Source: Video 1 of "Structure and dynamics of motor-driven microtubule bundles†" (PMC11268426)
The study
The authors mix purified, stabilized microtubules (bovine brain tubulin) with the molecular motor kinesin-14 (Xenopus XCTK2) and ATP, with or without the depletion agent polyethylene glycol (PEG), which pushes microtubules together. There are no cells. They study the filaments' motion by microscopy and their packing by small-angle X-ray scattering (SAXS).

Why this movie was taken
It is a check on the SAXS samples, which were loaded into 1.5 mm quartz capillary tubes, spun to the bottom, sealed and exposed to X-rays (typically 10 min once an hour for 12 h). Left: a still photograph of several loaded capillaries mounted for scattering. Right (red box, joined by red lines to one capillary): brightfield microscopy of a sample with 1% PEG and kinesin-14 in its capillary, filmed after SAXS. There is no fluorescent marker; the grey texture is brightfield contrast. Scale bar 100 µm. The frame interval and total duration are not stated, and no clock is visible in the frames seen.

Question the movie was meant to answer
What is the state of the material inside the capillary after the X-ray measurement, and does it show any motion?

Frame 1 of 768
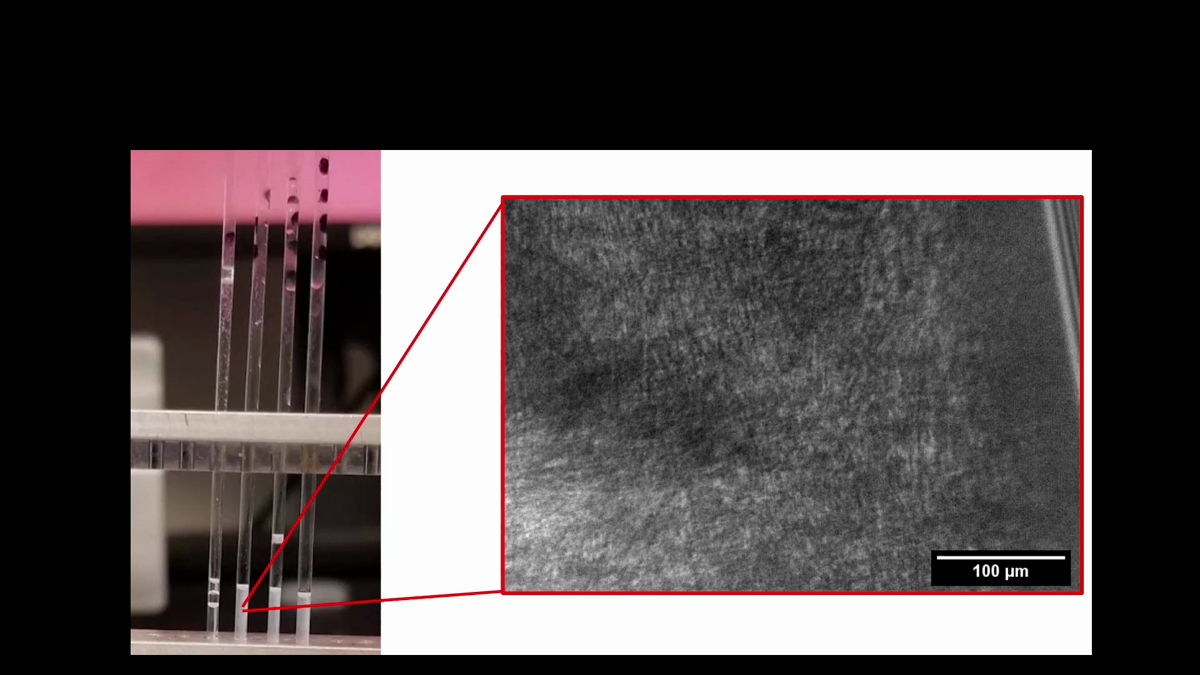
Purified, stabilized microtubules are packed here with kinesin-14 and ATP, with no cell to organize them. From other work, kinesin-14 holds one microtubule with a diffusing tail site while its minus-end-directed heads step on a neighbour; for the related motor Ncd this slides antiparallel pairs, whereas parallel pairs are crosslinked but locked in place (PMC7244531). PEG adds a passive attraction: filaments that touch free up volume for the polymer, which favours bundles even without motors. Bundling raises friction and packing, but also gives motors more neighbours to pull on. The test is whether this material stays intact, and perhaps active, after centrifugation and repeated X-ray exposure.

At this moment the microtubules form a dense, continuous fibrous mass rather than scattered filaments or isolated clumps. Single 25 nm microtubules cannot be resolved, so the fine streaks are probably bundles. They share a direction locally, running roughly along the capillary in the upper region and turning more crosswise lower down, so order is regional. Texture fades toward the capillary wall; the network may be sparser or pulled back there, although the curved glass could also weaken contrast. One frame cannot show whether the motors still work: sustained, directed bundle movement would suggest they do, though drift or settling must be excluded.

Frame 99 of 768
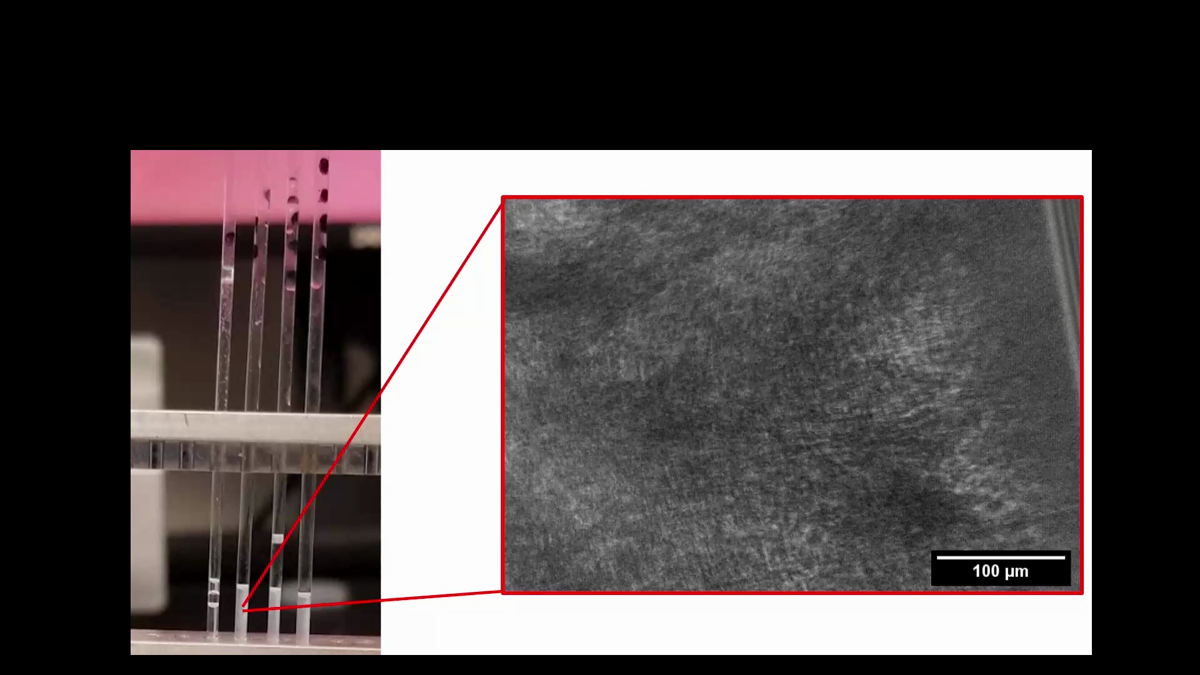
The microtubule network is drifting and turning inside the capillary, so the packed material remains mobile after centrifugation and X-ray exposure. Interior bundles move up the tube by roughly 100 µm, and in the first half they also shift toward the wall. Meanwhile the lengthwise bundles of the upper interior tilt through oblique angles to mostly crosswise by about midway. That turn is larger than the drift alone would bring in, so it points to real rotation rather than layers simply exchanging in focus. In the lower interior, order later weakens into a mix that includes near-lengthwise streaks, while bundles nearer the wall turn crosswise and fan outward. The wall itself stays put, so stage drift cannot explain this.

The likely driver is kinesin-14 still using ATP, which would stress the crosslinked bundles and make them extend, shear and bend while PEG keeps them in contact. In the study's companion recordings, bundles with 1% PEG still extend, but lines bleached across them stay single instead of splitting, so visible counter-sliding need not accompany the force. Fluid flow could contribute, and no ATP-free control is shown. The mass stays continuous, with no lasting tear. Fibrous texture now lies closer to the lower wall, so the earlier faint margin was not due to curved glass alone.

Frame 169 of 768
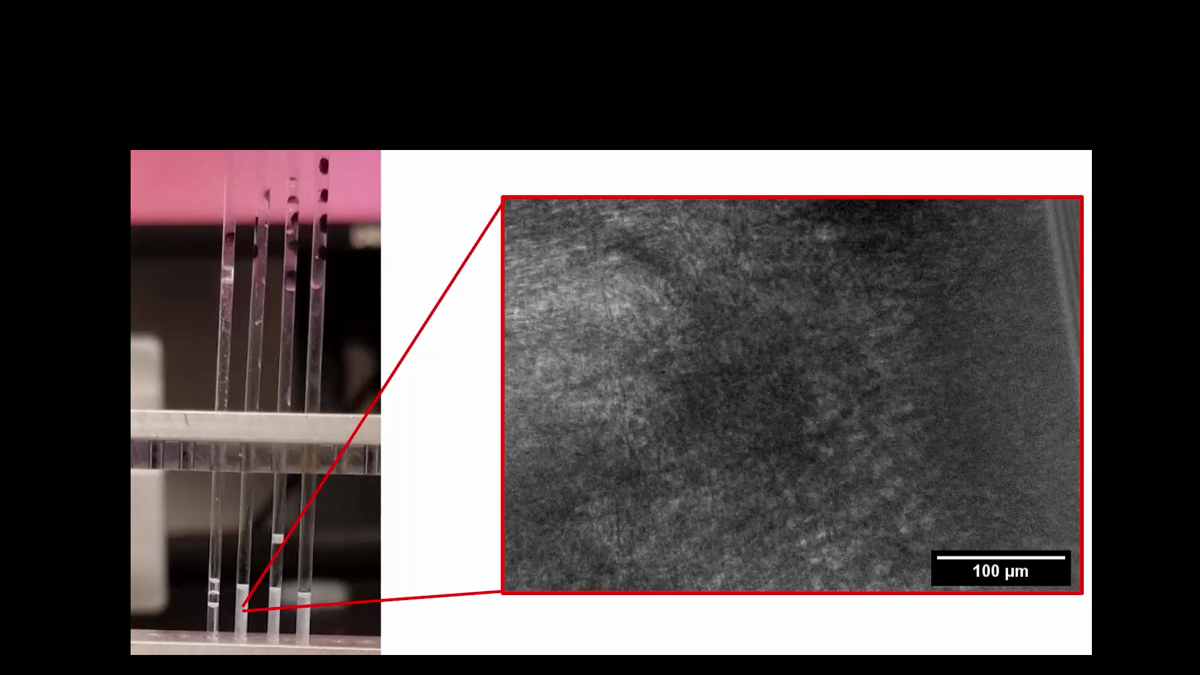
The microtubule network now flows faster up the capillary, as connected material that deforms as it goes. Patches of different contrast near the wall and bundles of the interior all travel the same way along it, on the order of 150 µm and mostly in the second half, while the glass stays put. Crosslinks from kinesin-14, plus PEG attraction, would let locally generated stress move whole domains.

Flow alone does not explain everything. Crosswise and lengthwise bundles first appear superimposed, probably as layers at different depths; crosswise streaks then dominate the upper interior as one coherent band, which shifts along the tube and ends up curving over on its wallward side. In other motor-driven microtubule networks, extension along aligned bundles makes them bend (PMC10165807), so motor activity is a plausible cause, though bulk flow could also shear them.

Because so much material passes through the view, some apparent realignment is differently oriented domains being carried in. Continued movement without a visible tear still suggests a mobile, connected network.

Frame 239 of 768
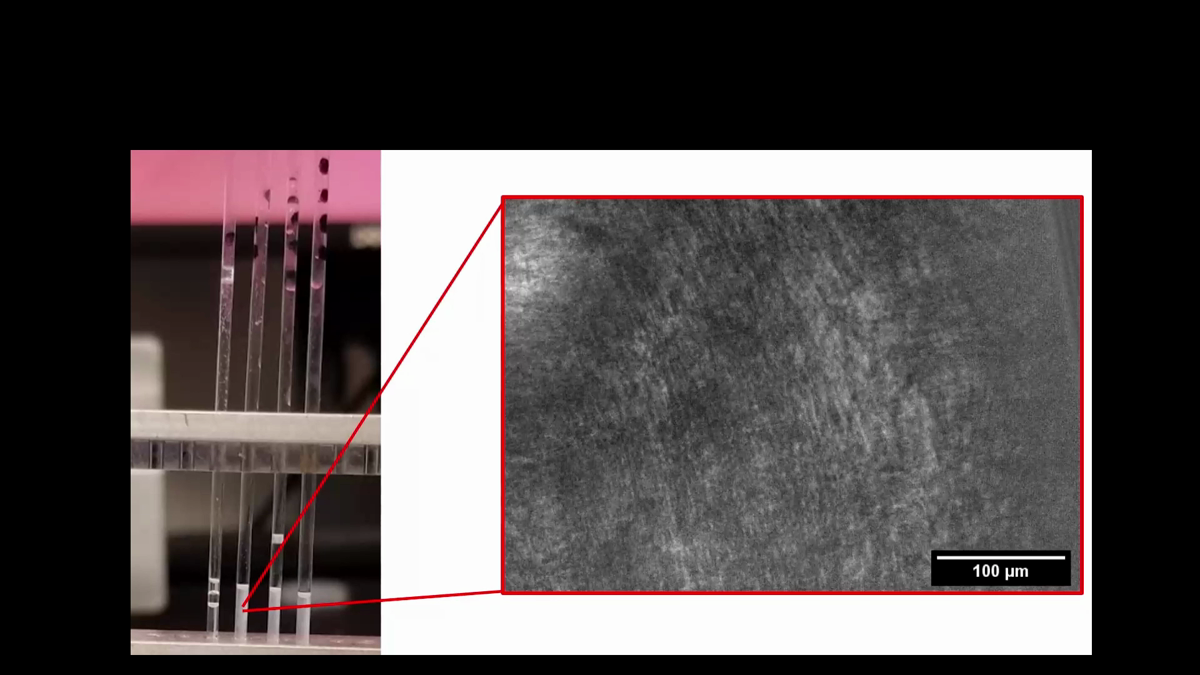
The network turns over its local order while streaming strongly: a mostly crosswise domain gives way to bundles lying nearly parallel to the capillary wall. Bundles across the view travel roughly 200 µm up the tube, and in the second half their path swings obliquely toward the wall. The crosswise band leaves the upper interior this way. Lengthwise streaks then emerge behind it, and midway the two are joined by an arch of bundles that curve from one direction into the other. Later the lengthwise streaks cover much of the interior, while a bright patch nearer the wall advances with the stream.

That arch suggests a bend in connected material rather than two unrelated domains passing through. Layers entering focus could still contribute, because the wall's bright edge fades almost completely without moving, which points to a slow drift in focus. Bundles extended by kinesin-14 could buckle, with flow then shearing the bend along the wall; the images cannot separate these causes. No lasting gap opens, and fast transport whose direction changes makes passive settling less likely, but without an ATP-free control motor activity remains an inference.

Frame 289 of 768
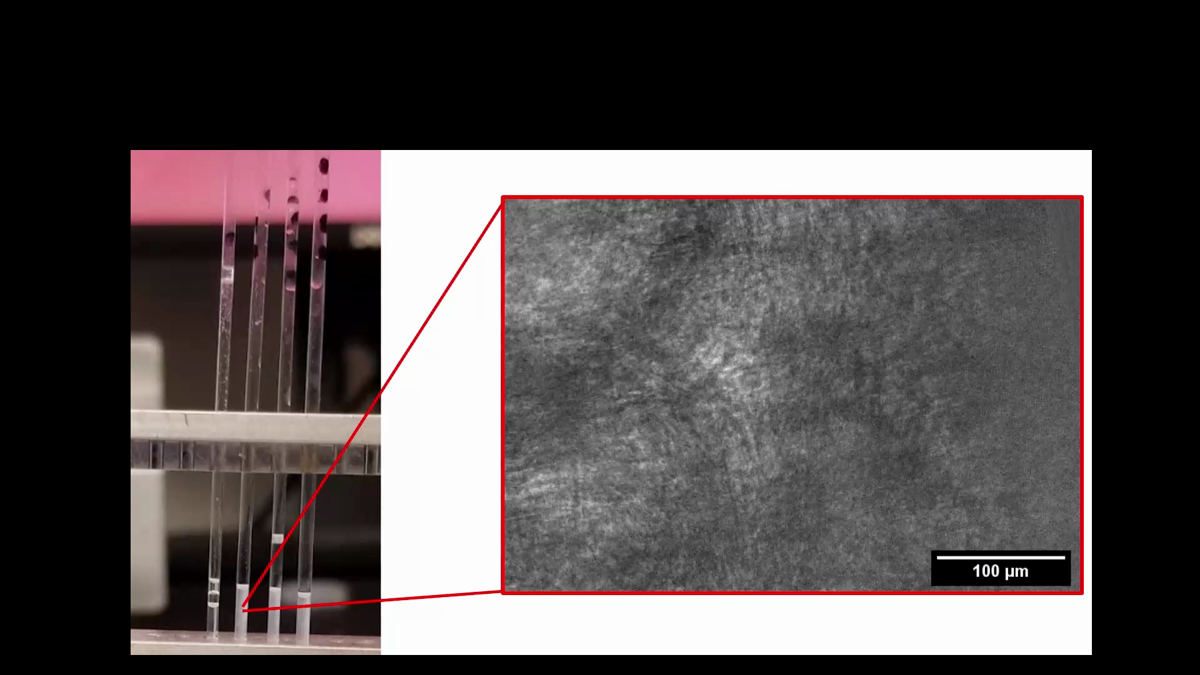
The network does not settle into the lengthwise alignment it had just formed, because its flow keeps carrying new material through. Bundles move up the tube by roughly 130 µm and toward the wall by 100 to 200 µm, with the wallward part growing as the interval goes on. The lengthwise bundles first dominate the interior, then give way on the side farther from the wall to crosswise bundles, which spread inward and end up as gently curved, fanning streaks. Lengthwise streaks persist nearer the wall, so the two orientations meet along a junction beside a bright patch. In the second half, a dark patch and this bright one both travel about 100 µm obliquely, toward the wall and up along the tube.

Much of the change is therefore transport, but the streak pattern also changes around the moving patches. Repeated loss of alignment fits motor-driven extension and bending of bundles, with kinesin-14 crosslinks and PEG attraction probably transmitting stress between domains. However, layers entering focus could mimic part of the turning, and residual flow remains possible. No lasting gap opens, so the material appears to rearrange while staying connected.

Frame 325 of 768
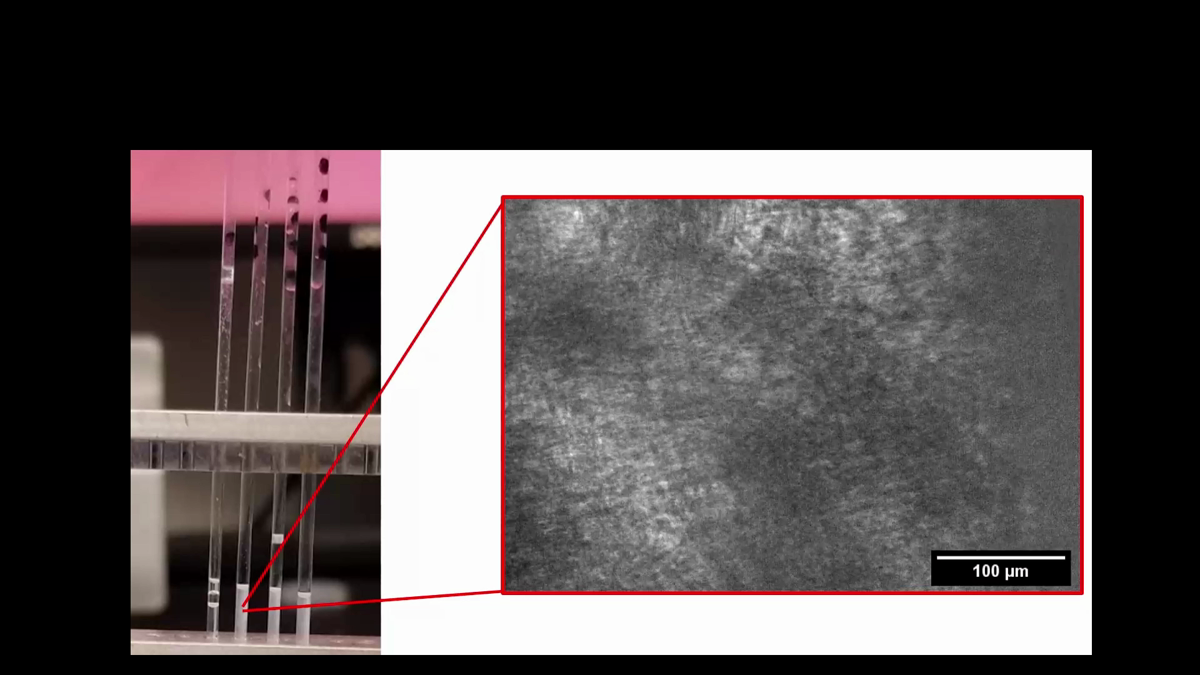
The network turns its stream toward the wall and brings crosswise order with it, so the lengthwise alignment proves short-lived. Bundles travel roughly 100 to 190 µm wallward but only a few tens of micrometres up the tube, whereas both components had been strong before. Early on, crosswise bundles arch over into lengthwise ones on their wallward side, as a connected bend would. The lengthwise domain then leaves up along the tube while crosswise bundles spread through the interior and dominate it from about midway. Later, short lengthwise streaks appear across them deeper in the interior, but the end state is still mainly crosswise.

Bundles extended by kinesin-14 could buckle repeatedly, so no alignment stays stable. However, the two orientations sometimes cross as a grid, first in the upper interior and later lower down. This is best explained by stacked layers at different depths in the thick sample, so some of the apparent turning is probably one layer replacing another in view.

A dark, wedge-shaped domain advances about 120 µm, almost straight toward the wall, showing continued bulk transport; without a control lacking ATP, residual flow remains possible.

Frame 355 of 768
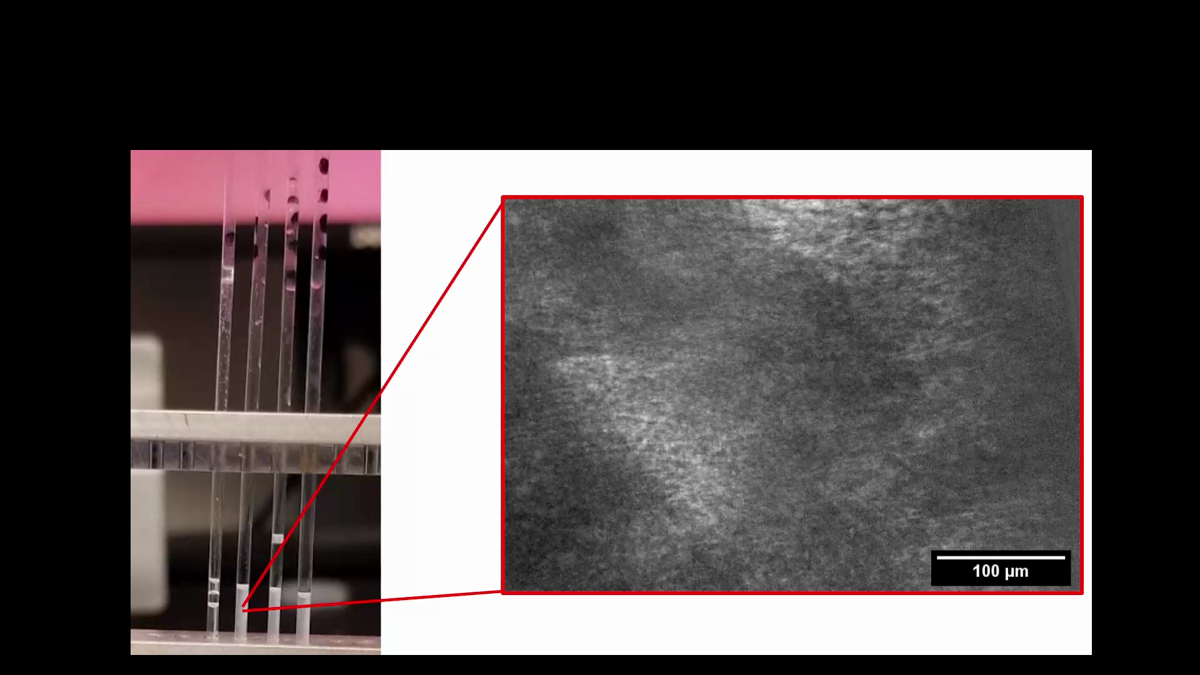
The network keeps its crosswise order and makes it more uniform while its wallward flow begins to slow. The lengthwise streaks that crossed the interior fade early, leaving crosswise bundles that spread into a shallow fan toward the wall. Because those bundles already dominated beneath or above the lengthwise set, one layer leaving focus probably explains much of this change; it need not mean that bundles rotated.

Meanwhile, the bright crosswise domain narrows into an oblique band. The darker region behind it, in the far interior, advances wallward by nearly 100 µm, while the band itself shifts only 30 to 45 µm, so the dark region encroaches on it. That darker region still has some fine texture, so it is probably not a tear; its bundles could be sparser, out of focus or tilted toward the viewer. Motor-driven extension could stretch and shear connected bundles into this fan, but bulk flow could also shape it. The band's narrowing alone does not show contraction, since brightness here is not a direct measure of filament density.

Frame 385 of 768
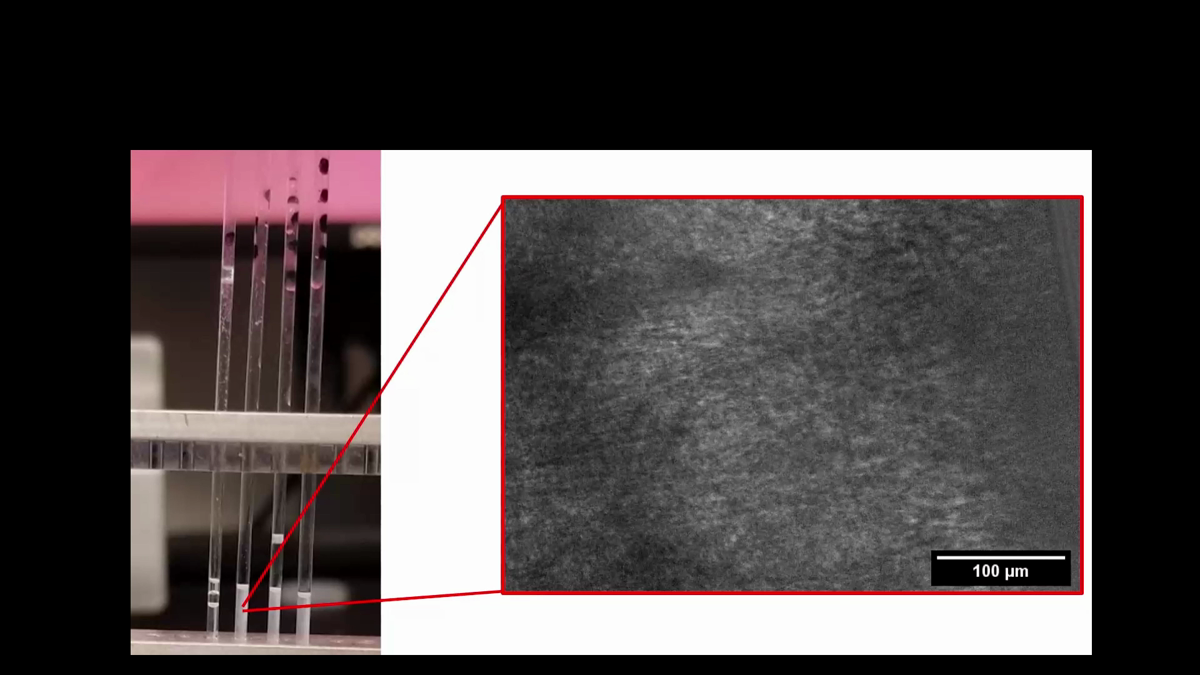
The network keeps its broad crosswise order through this interval while the dense-looking domain within it breaks up. The bright oblique band shifts wallward by several tens of micrometres, splits into two patches about midway and ends as a diffuse area, and the darker region of the far interior follows it. Bundles in and around the band stay mostly crosswise, so redistribution of material, or a change in its depth or tilt, can occur without loss of alignment.

Midway, a long, gently bowed bundle runs from the darker region into the lower bright patch, then tilts slightly and fades. If it lies in the same layer, the darker material is connected to its brighter neighbour, supporting the earlier view that this is not a tear. Kinesin-14 sliding could extend and bow such bundles while crosslinks and PEG attraction hold neighbours together, but bulk flow could spread the band too. The bundle's fading more likely reflects it leaving focus than disassembly, since the microtubules are stabilized.

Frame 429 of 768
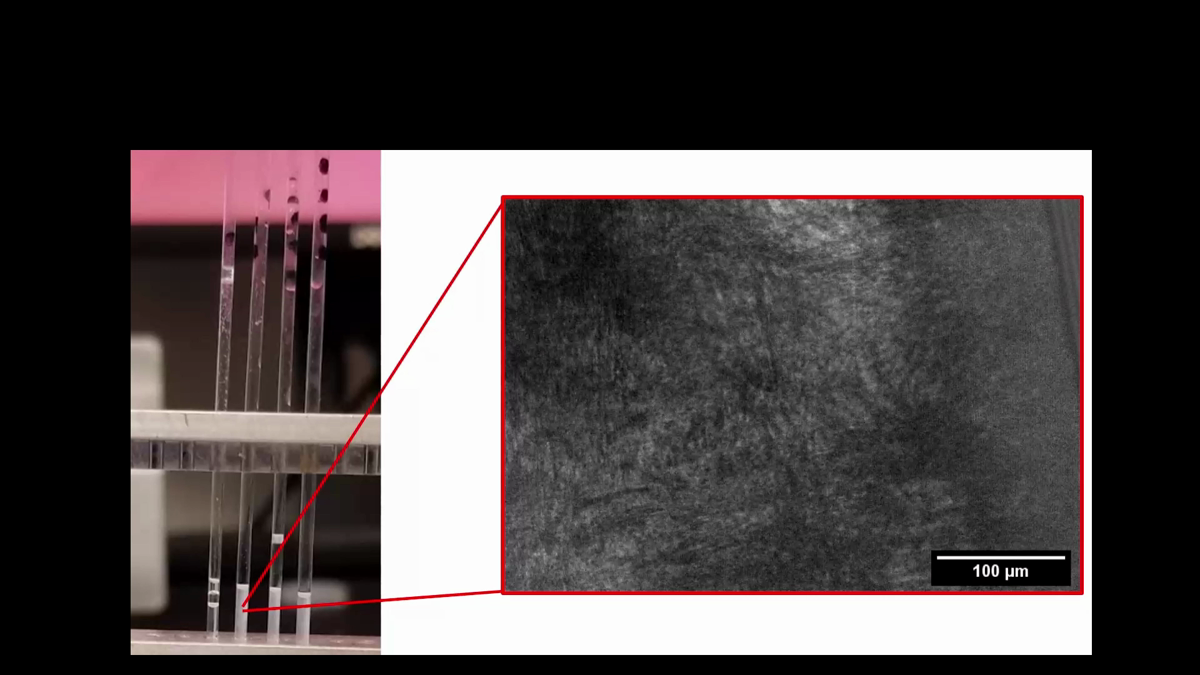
The network slows to about a fifth of its fastest earlier pace and loses its broad crosswise order again. Wallward movement falls to a few tens of micrometres, and bundles in the lower interior drift down the tube by about 50 µm, the first downward transport seen. Crosswise bundles still dominate early, tilting slightly. Near midway, lengthwise streaks appear across them in the bright domain on the wallward side, then strengthen in the far interior. By the end, lengthwise bundles fill much of the far interior, the middle is mixed, and crosswise bundles persist mainly farther down the tube.

With so little transport, carriage cannot explain this switch well. The two sets overlap before one takes over, so layers changing depth probably explain part of it. Wallward, though, streaks end up splaying obliquely around a newly dark wedge, as a bent, sheared domain would. Kinesin-14 could extend and buckle bundles this way, though residual flow could also shear them.

Beside the wall, fine texture has faded and the smooth strip is broader and brighter. The wall's edge has gone from faint to dark without moving, so drifting focus is a strong alternative to a retreat of the network from the glass. No tear opens within the mass.

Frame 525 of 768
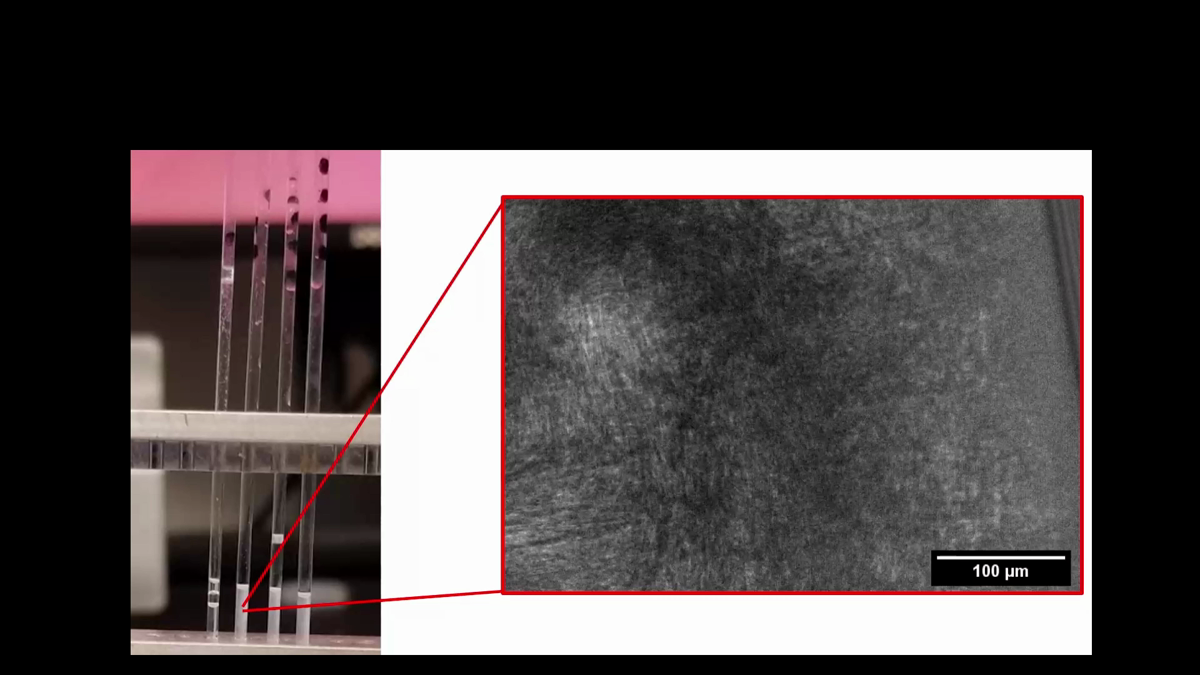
The network picks up speed again with a new flow pattern: bundles still head toward the wall, but along the tube different regions now move in opposite directions. At first, the bright domain on the wallward side shifts about 60 µm toward the glass and stretches, while the dark wedge below it moves roughly 50 µm down the tube, as does much of the lower interior. In the second half the whole view streams more than 100 µm wallward; near the wall it also runs down the tube, whereas a bright domain deep in the interior rises. Opposed motion in neighbouring regions would shear or bend connected bundles. It argues against steady settling, and fits the self-generated flows of other motor-driven microtubule networks, although a circulating bulk flow is possible and there is no ATP-free control.

Interior order breaks into a mixed, then grid-like texture, probably stacked layers, before lengthwise bundles dominate the bright domain and crosswise ones fan out below it. Motor-driven extension could repeatedly bend bundles this way.

Some fine texture returns to the smooth strip, so the apparent retreat from the wall was not lasting contraction or detachment. The wall's edge keeps darkening without moving, so changing focus may account for part of this.

